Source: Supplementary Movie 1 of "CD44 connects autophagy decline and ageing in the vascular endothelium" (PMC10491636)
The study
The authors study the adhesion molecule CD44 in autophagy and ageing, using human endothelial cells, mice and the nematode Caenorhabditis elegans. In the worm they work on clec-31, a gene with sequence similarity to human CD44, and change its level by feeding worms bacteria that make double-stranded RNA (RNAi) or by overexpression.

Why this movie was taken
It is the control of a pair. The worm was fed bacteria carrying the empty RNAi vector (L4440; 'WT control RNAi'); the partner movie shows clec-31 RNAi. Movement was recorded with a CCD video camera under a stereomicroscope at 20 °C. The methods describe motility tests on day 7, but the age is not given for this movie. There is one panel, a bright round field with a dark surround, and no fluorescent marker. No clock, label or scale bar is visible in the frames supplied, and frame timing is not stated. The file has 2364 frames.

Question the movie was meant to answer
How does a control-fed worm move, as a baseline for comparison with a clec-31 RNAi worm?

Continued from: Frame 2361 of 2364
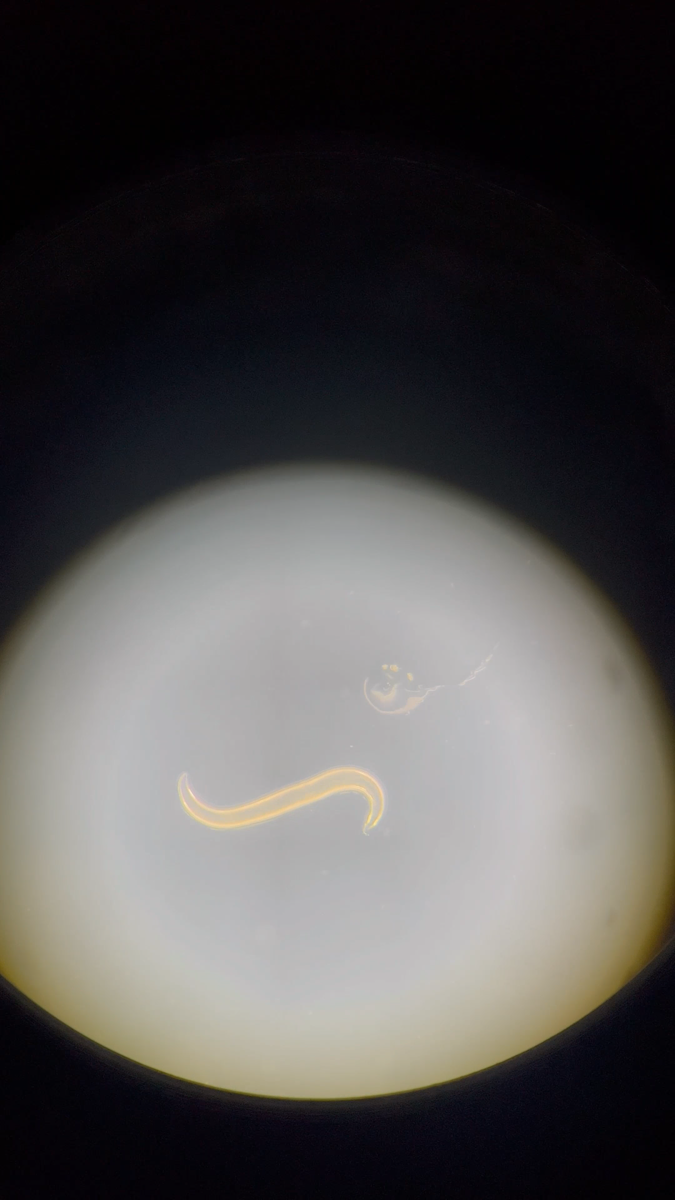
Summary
A worm moves by contracting body-wall muscle on one side while relaxing the other. From other work, cholinergic and GABAergic motor neurons do this in alternation, and interneurons select forward or backward waves. This control worm bent on both sides but stayed in nearly the same place: its centre never strayed more than about a tenth of a body length. Its bends travelled tailward between frames 1 and 256 and a little further to 416. The trunk was then parked to about frame 886 while the head kept searching in weakening flexions. From frames 886 to 1251 bends travelled headward, from tail to nose, the backing pattern, although the front moved first and the tail was recruited last. The head began a tailward bend again by frame 1351. Between frames 1481 and 1691 one bend ran rearward to the tail and a same-side bend replaced it, but the opposite bend between them died in the neck. The next forward bending was slower, to frame 1986, and crept to about 2170. Backing then resumed by frame 2231 and continued to frame 2361. Waves in both directions slipped over the substrate. Poor traction and shallow, one-sided midbody bending could both explain the missing progress. During pauses the trunk wave itself stopped, probably because locomotor drive was low. Neural activity was inferred from posture, not seen.

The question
The movie answers this partly. The control worm moves intermittently: it makes bends of both signs, sends waves forward (frames 1 to 256 and 1481 to 1986) and backward (886 to 1251 and 2231 to 2361), and pauses with its head still active (326 to 886). Net travel of its centre over the recording is about 3% of body length. The movie therefore gives a qualitative baseline of bending and coordination, not of speed. Without a clock, scale, stated age or known surface, rates cannot be given in real units.

In the partner movie the clec-31 RNAi worm does travel: about 0.77 body lengths in roughly three forward cycles (its frames 1 to 801), or a quarter of a body length per cycle, against one or two hundredths in the control's forward bout. Its midbody alternates sides in each cycle. It also stalls, reverses and turns later. The difference points toward better travel in the knockdown worm, but these are two single worms whose ages, plates and frame timing are not matched on screen, so no effect of clec-31 can be claimed.

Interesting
First, nearly all wave motion is lost to slip (frames 1481 to 1691, 2231 to 2296). A liquid film or a poorly gripping cuticle could cause this, but the partner worm gains ground on a surface that looks similar, so weak midbody bending in this worm deserves equal weight. I am confident of the slip, not of its cause. Filming the same worms on dry agar, on wet agar and in buffer of known viscosity would separate these.

Second, both stalls with an active head ended in backing (frames 326 to 1001 and 1986 to 2231), and in both the front moved before the tail. They may be a circuit state preceding reversal rather than muscle fatigue. With two examples, I am only tentative. Calcium imaging of AVA and AVB, or optogenetic AVB activation during a pause, would test this.

Third, the midbody hardly alternates. From about frame 1153 to the end it stays bent to one side or nearly straight while head and tail change sides, and in frames 1481 to 1691 a counter-bend vanishes in the neck, leaving the body briefly C-shaped. This could be weak drive to one side, stiffness, or a new head bend starting too soon. I am confident of the pattern, not of its cause. Curvature maps with midbody muscle calcium imaging, across ages and in clec-31 RNAi worms, would tell.

